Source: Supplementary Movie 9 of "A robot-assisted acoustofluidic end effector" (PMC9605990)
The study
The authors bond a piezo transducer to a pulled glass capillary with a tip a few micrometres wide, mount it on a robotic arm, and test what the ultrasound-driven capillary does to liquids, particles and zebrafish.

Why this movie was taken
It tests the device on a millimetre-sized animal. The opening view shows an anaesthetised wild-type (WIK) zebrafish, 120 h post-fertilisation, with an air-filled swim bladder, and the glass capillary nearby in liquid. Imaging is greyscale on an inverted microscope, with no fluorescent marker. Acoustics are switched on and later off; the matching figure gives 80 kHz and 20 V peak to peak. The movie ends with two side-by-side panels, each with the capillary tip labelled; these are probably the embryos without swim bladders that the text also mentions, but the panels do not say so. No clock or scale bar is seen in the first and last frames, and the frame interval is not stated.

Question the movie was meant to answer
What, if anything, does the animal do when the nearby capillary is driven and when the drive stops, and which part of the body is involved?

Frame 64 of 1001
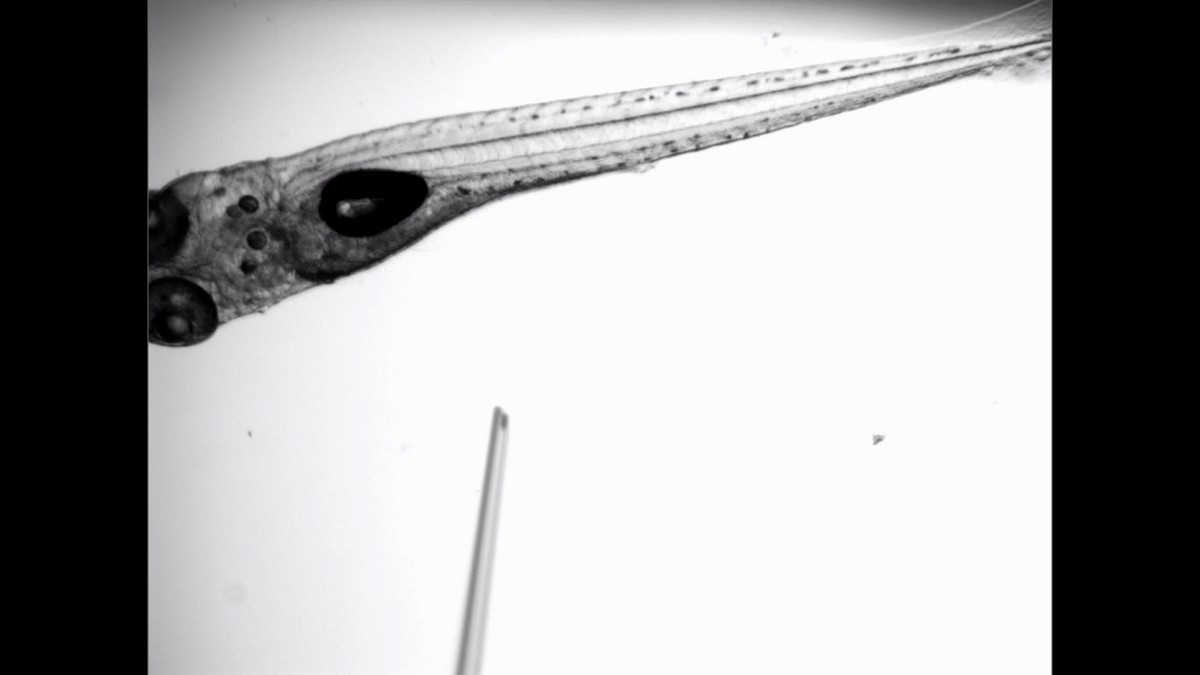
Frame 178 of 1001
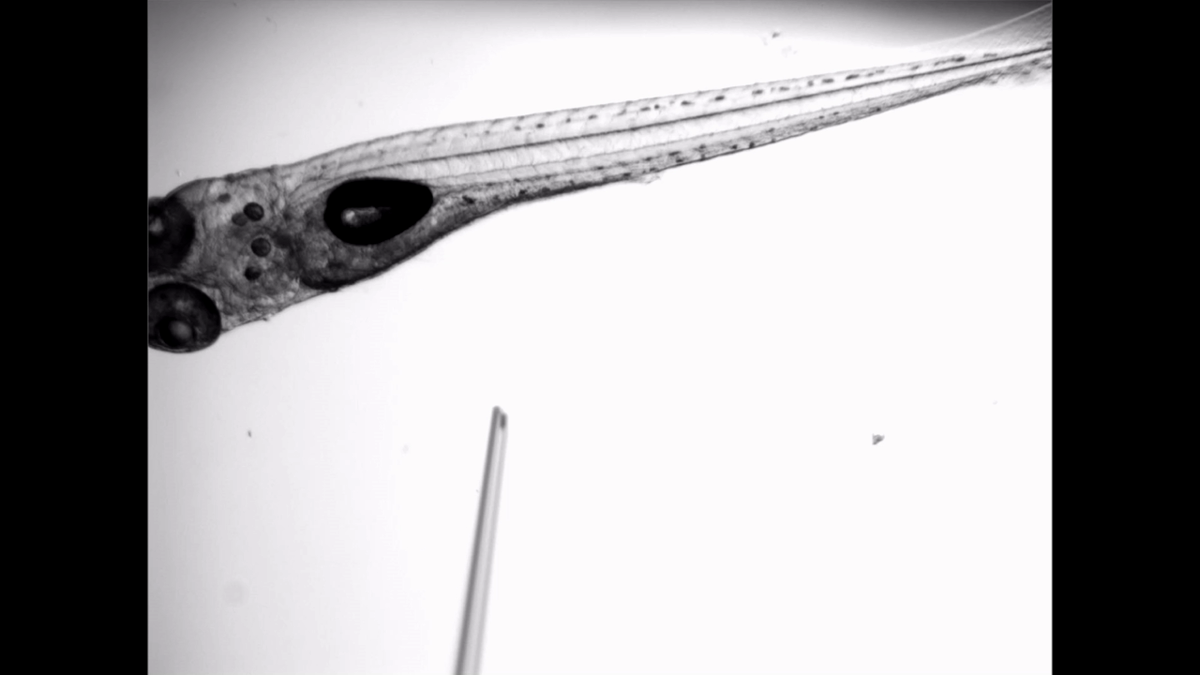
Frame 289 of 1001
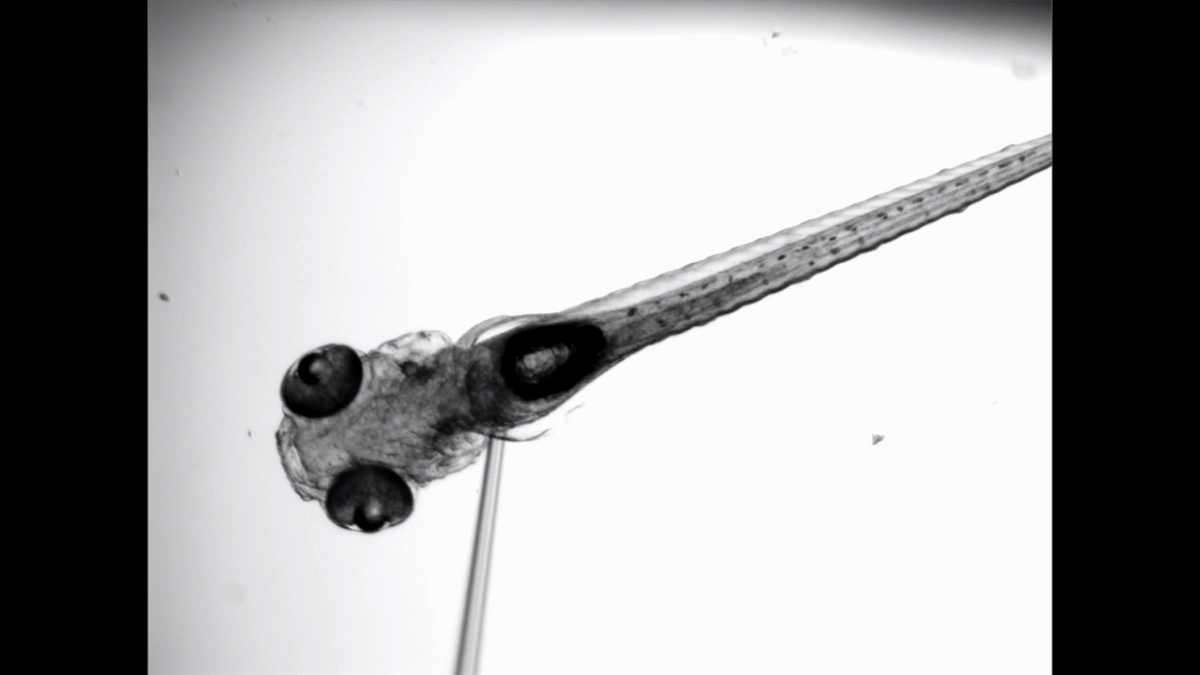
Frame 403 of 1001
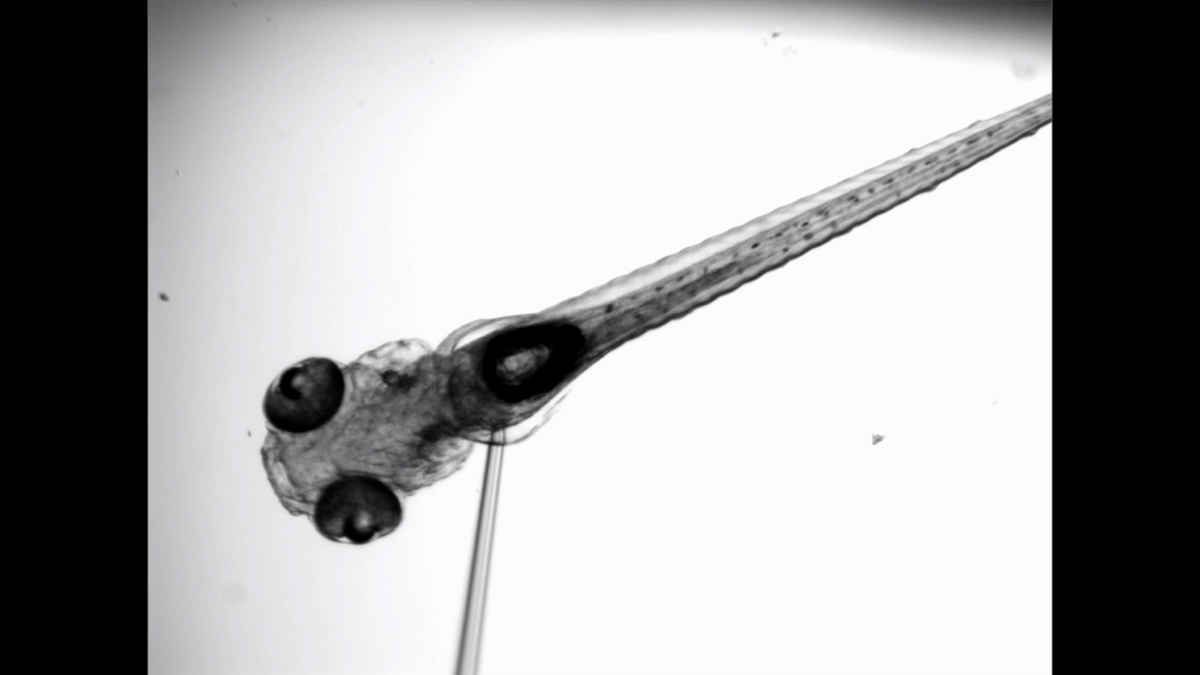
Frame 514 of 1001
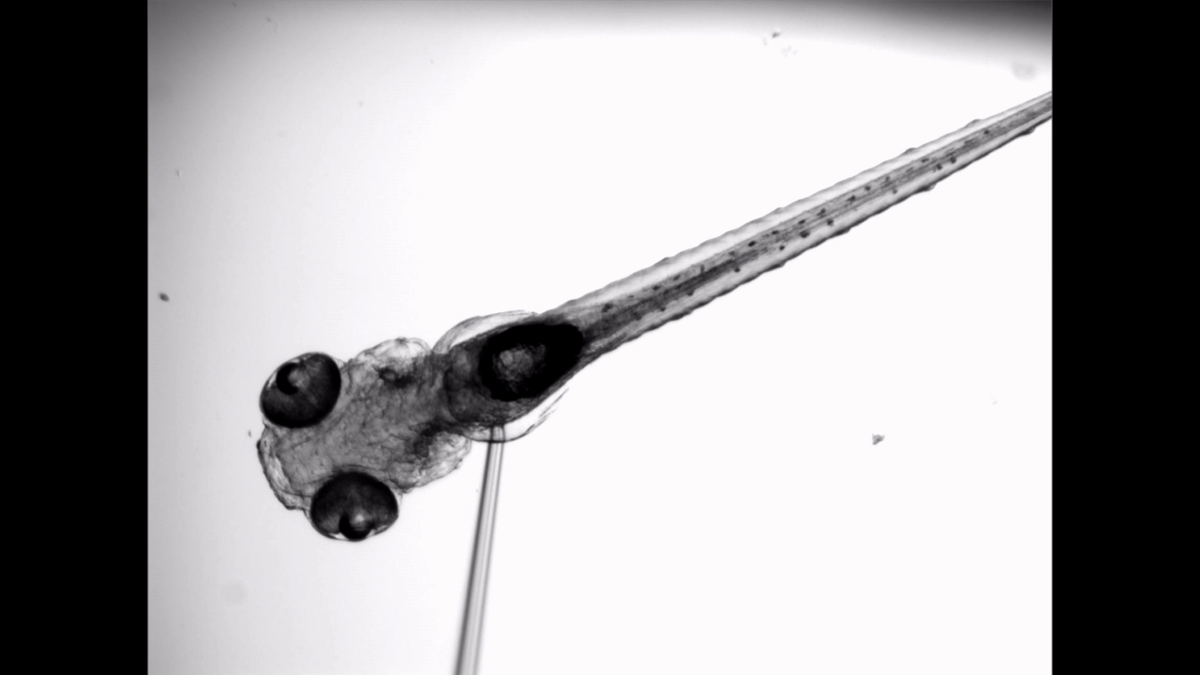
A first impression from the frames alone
The roll may have two phases: the belly and bladder first align with the tip, then the body overturns at the tip. Frames: the roll starts while the larva is still clear of the glass. The eyes and the dark otolith spots, seen obliquely at 188, converge by 238-263 into near-profile with the belly side facing the tip. Only after that does the body turn to a dorsal or ventral view, by 288. Inference: a pull on the off-centre gas would first turn the bladder toward the source. If the tip lies above or below the bladder plane, the pull would become mostly vertical at close range and roll the body further. The bladder would then act like a compass needle for the field, so roll angle would report force direction. Streaming shear or buoyancy could also roll a fish without righting reflexes.

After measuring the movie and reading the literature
Zebrafish larva rolls over as ultrasound captures it
One anaesthetised zebrafish larva drawn to a vibrating glass tip rolled slowly on the way in and then turned over within about three camera frames of touching it; one of two embryos without a visible swim bladder also rolled on the way in but neither turned over like this, so the cause is untested.

What cannot be tested comes first. Whether the bladder causes the roll needs a change of tip height, deflation in the same fish, or a side view, and this movie has none. The account below rests on one larva in one trial.

When that limp five-day-old larva starts to move, it also rolls about its long axis. At rest its two larger ear stones sit 35.8-35.9 pixels apart. From the first moving exposure the gap shrinks at every exposure to 18.1 pixels, while the bladder is still 119 pixels from the tip. This is about 15-20 degrees of roll, though the model is imperfect and the smaller stones give noisier values. The next exposure shows a true profile, with the belly first overlapping the glass. Eye separation is then 95, 115 and 119 pixels in successive exposures and steady at 119-120 until release. Lens focus passes from the lower eye to the upper one, so the fish rolled on through profile rather than rebounding. The rolled pose persists after release.

So slow roll at a distance and fast overturn at contact are both seen. One correction is needed: profile arrives at contact, not at frames 238-263. At about eight exposures per second, the fast phase rests on three or four images.

The cause remains open. Two younger, yolk-bearing embryos with no visible bladder close the movie. In one of two, the eyes merge during approach, the pair narrowing from 93 to 73 pixels, with the tip on its dorsal side. Approach roll can therefore occur without a visible bladder. Against a bladder-free account, neither embryo overturns abruptly (0 of 2). The right one also widens its eye spacing again, to 84 pixels, on its last move, so its roll is not simply one-stage. In the bladder larva, the overturn occurs while projected bladder-tip distance is flat or rising (51 to 76 pixels), which favours pivoting on the glass but does not exclude an out-of-plane pull. Streaming is plausible from other movies at other frequencies, but no tracer shows flow here. Buoyancy alone is unlikely.

The paper describes attraction, trapping and release and plots translational speed; Fig. 6 pictures the roll without comment. Its supplements add only that trapping was reproducible. Long-axis acoustic rotation is already known for worms held at driven bubbles and for zebrafish larvae. What remains is an undescribed timing detail in one fish.

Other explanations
1. Bladder as compass needle with the tip out of plane (first reader), about 25%. For: slow roll brings the ventral side into the plane of the tip; continuing the same way to a ventral view is what a tip nearer the camera would give; abrupt overturn seen only with a bladder (1 of 1 versus 0 of 2). Against: approach roll in 1 of 2 bladderless embryos; projected bladder-tip distance does not fall during overturn. Tip height unknown.

2. Streaming shear alone, about 15%. For: out-of-plane shaft vortices and tip vortices exist in this device at other frequencies. Against: specks in the fish segment look stationary, and the roll angle holds steady from 291 to 737 instead of spinning. No tracers, so untested.

3. Passive buoyant righting after lift-off, about 8%. For: larvae are near roll-unstable and righting needs an active reflex, so little torque is needed; the rolled pose persists after release. Against: motion begins with drive-linked translation and jumps at contact; passive torque should be small.

4. Video artefact, <2%. Held frames exaggerate abruptness, but the drift is monotonic across exposures against a flat baseline.

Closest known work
NEAREST: PMC4814581 (opened in passages). C. elegans attracted to and held at ultrasound-driven bubbles, then rotated about its long axis by out-of-plane streaming. Same: attraction, holding, long-axis roll. Differs: bubble is in the device, a worm, tuned continuous or stepwise rotation.
PMC7892888 (opened in passages): zebrafish larvae rotated by a single acoustic streaming vortex. Same animal and motion; differs: continuous, in a channel, no point tip.
PMC10944478 (opened in passages): larvae reoriented by acoustic restoring torque from orthogonal transducers. Closest to orientation reporting the field; differs: standing-wave trap, no mention of the bladder found.
PMC10006170 (opened in passages): roll near-instability and an active, bladder-dependent righting reflex; not acoustic.
PMC5118718 (opened in passages): trapping of zebrafish eggs; no roll found.
PMC9605990 (opened, source): pictures the roll, plots only translation.
PMC4438614, PMC8956268: not opened (listings).
LEFT AS NEW: only the timing in one larva, slow roll during approach and fast turn at contact with a point source.

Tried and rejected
Automatic circle detection of eyes: failed because eyes are clipped and overlap. My by-eye fast-phase spacing (105, 128 px): replaced by segmentation, which fails before contact where eyes merge. Fixed dark threshold for the bladderless eyes: drifted as the panel darkened; rescaled. Bounce at profile: judged unlikely from lens focus. Roll before drive: flat baseline. Bladder size as roll gauge: nearly unchanged through the slow phase, so uninformative. Left closing panel: mainly pitch, head defocuses. My first verdict, 'not supported', was too strong, since the bladderless roll is not equal.

